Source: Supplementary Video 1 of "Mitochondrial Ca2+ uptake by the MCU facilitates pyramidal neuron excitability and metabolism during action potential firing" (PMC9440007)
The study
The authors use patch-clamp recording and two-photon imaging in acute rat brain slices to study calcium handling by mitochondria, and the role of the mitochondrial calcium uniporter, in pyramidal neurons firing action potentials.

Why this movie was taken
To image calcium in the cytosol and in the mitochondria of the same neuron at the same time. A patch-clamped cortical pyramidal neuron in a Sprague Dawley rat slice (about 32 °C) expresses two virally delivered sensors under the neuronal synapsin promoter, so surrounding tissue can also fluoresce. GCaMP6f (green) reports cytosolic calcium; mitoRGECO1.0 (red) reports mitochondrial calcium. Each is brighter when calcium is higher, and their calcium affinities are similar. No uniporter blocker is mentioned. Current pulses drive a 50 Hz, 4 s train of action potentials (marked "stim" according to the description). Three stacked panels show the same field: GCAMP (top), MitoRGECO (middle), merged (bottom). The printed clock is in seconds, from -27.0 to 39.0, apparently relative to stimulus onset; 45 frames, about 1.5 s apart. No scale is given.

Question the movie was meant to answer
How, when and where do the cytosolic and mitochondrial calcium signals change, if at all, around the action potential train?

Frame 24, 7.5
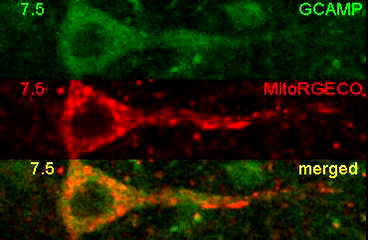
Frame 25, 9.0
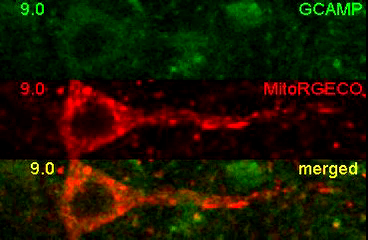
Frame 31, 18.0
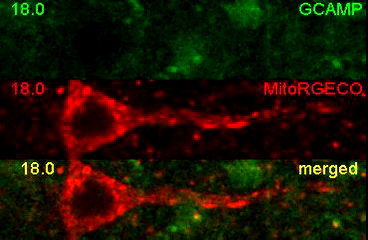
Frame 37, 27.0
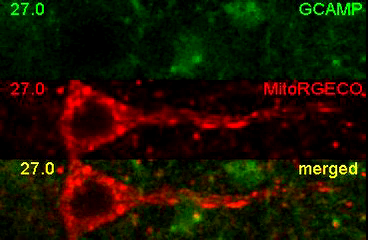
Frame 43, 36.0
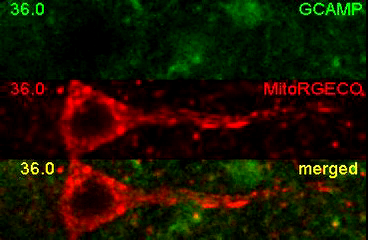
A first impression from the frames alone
Matrix calcium signal settles on a near-plateau that outlasts the cytosolic transient by more than 20 s. Frames: MitoRGECO peaks at 6.0-7.5 s, fades slightly until about 22 s, then is almost level to 39 s, keeping roughly 80-90% of its gain. GCaMP6f is back at rest by about 16-18 s. A single slow exchanger draining a free pool would give a continuing decay, whereas a small early loss followed by a near-flat level suggests a clamped or stored pool. Possible causes are calcium-phosphate buffering, exchanger limitation by matrix sodium or membrane potential, or sensor saturation masking real efflux. The soma and dendrite fade by similar fractions although they loaded at different times, which fits a common ceiling, either biological or from the sensor. The retention is seen; its mechanism is inference.

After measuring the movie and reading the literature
Mitochondria hold calcium long after firing stops
In the one neuron filmed, free calcium clears within seconds of a four-second burst of spikes while the mitochondria stay bright to the end of the movie; the paper already plots this as the start of a minutes-long recovery, probably stretched by a sensor near its ceiling.

The limits come first. This is one neuron and one train, the only other movie has no matrix sensor, and none of the tests that would fix the mechanism can be run on these frames.

What is seen: during 200 spikes calcium floods the cytosol and then the mitochondria. The cytosol clears quickly; somatic GCaMP6f falls with a time constant near 2 s and is under 1% of peak by 18 s. Somatic MitoRGECO peaks at 6-7.5 s and still holds about 87% of its gain at 39 s; 17 of 18 somatic blocks keep over 70%. The first reader's core observation is right for the soma.

Two parts need correcting. First, the plateau is a slope: about 10% of the gain goes between 9 and 21 s and 3% more by 38 s, with early loss exceeding late loss in 16 of 18 blocks. Clipped pixels, 3.5% of the total, flatter the plateau, but unclipped pixels agree. Second, soma and dendrite do not fade alike: proximal dendrite keeps about 85-88%, middle dendrite about 100%. I do not trust that as biology, because the dendrite moves and its baseline climbs before the stimulus.

Why so flat? The source paper answers most of it. Over minutes the somatic signal returns to baseline with a time constant of about 145 s in seven cells, attributed by citation to the sodium-calcium exchanger. A low-affinity sensor half-recovers in about 50 s against about 180 s for mRGECO, and the authors judge that saturation contributed to response size. That is close to the first reader's own refutation test. Fig 2c, apparently this cell, shows the soma dimmed by 180 s, so no permanent clamp is needed.

Saturation is not the whole story. In every simulated case a ceiling makes decay start slowly and speed up; the soma does the reverse. Three of the paper's sample traces show the same early sag without comment. Biphasic decay after large loads is published for layer 5 neurons, with faster constants, and phosphate buffering is described in motor terminals. Phosphate, exchanger limitation, pH, unequal mitochondria and slight focus change are not separable here; single control puncta vary by about as much as the sag.

Verdict: real retention, already reported and plotted, with its main confound tested by the authors. What is left is a small early component and a doubtful soma-dendrite difference, in one cell.

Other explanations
Percentages overlap; these are contributions, not exclusive alternatives. 1. Calcium clamped by matrix calcium-phosphate: about 15-20% as main cause. For: convex two-phase shape; proposed mechanism in motor terminals. Against: mLaRGECO peak lacks a clear plateau with frequency; the published soma trace fits one exponential over minutes. Total matrix calcium never measured. 2. Pure sensor ceiling hiding ordinary fast efflux: about 10%. Against: wrong curvature, and mLaRGECO still needs about 50 s. 3. Display clipping: real but minor, 3.5% of pixels; unclipped pixels keep 0.86. 4. Focus or bleaching producing the early somatic sag: about 15%. Puncta median stable, soma shift about 0.1-0.2 px, but no z control and puncta scatter is as large as the sag. 5. GCaMP bleed-through producing the sag: about 3%; GCaMP tau 2.3 s against 12-16 s. Nuclear red does rise to about 25 levels and falls to about 17, so out-of-focus haze is present; it follows the mitochondrial, not the GCaMP, time course. 6. Truly slower clearance in the apical dendrite: about 20%; motion confounds it, though Fig 2c shows the dendrite bright at 180 s while the soma has dimmed (by eye).

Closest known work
Nearest: PMC9440007 (source, opened): same experiment and result, including a low-affinity sensor control. Next: PMC8906805 (Stoler et al. 2022, eLife; opened at passages): mitoGCaMP6m in layer 5 pyramidal somata and dendrites; large elevations outlast the cytosol by tens of seconds and decay biexponentially (about 0.7 and 28 s). Same: dissociation, two phases. Differs: mouse, sensor, 50 rather than 200 spikes, faster constants. PMC6872662 (Lin et al. 2019; opened at passages): in vivo, over 75% of mitochondrial transients last 60 s or longer; plateau kinetics discussed. PMC4085874 (opened at passages): motor terminals, matrix calcium limited to 1-2 uM by calcium-phosphate; plateau during, not after, stimulation. PMC4214425 (opened at passages): LAR-GECO1.2; CGP37157 slows matrix recovery in neurons. PMC6336351 (abstract only): calcium-phosphate in heart mitochondria. Left as new after these: only the 12-16 s early component at this load and the possible lack of fading in the mid dendrite, each in 1 cell.

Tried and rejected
Clipping as sole cause (unclipped pixels retain 0.86). Bleaching as main cause (puncta median stable, though individual puncta scatter). A first puncta control chosen by mean baseline brightness drifted before and after the stimulus because of motion, and was replaced by local maxima. GCaMP bleed-through (wrong time constant). Pure sensor ceiling (wrong curvature at four resting levels, two Hill slopes, three peaks). Wide strips to remove in-plane drift left the mid dendrite at 1.00-1.02; focus change remains possible. Measuring the Fig 2c dendrite at 180 s failed: figure files are not in the sandbox. Corrected on review: clipped-pixel denominator is 4,283; an earlier statement that nuclear red barely rises was too strong.

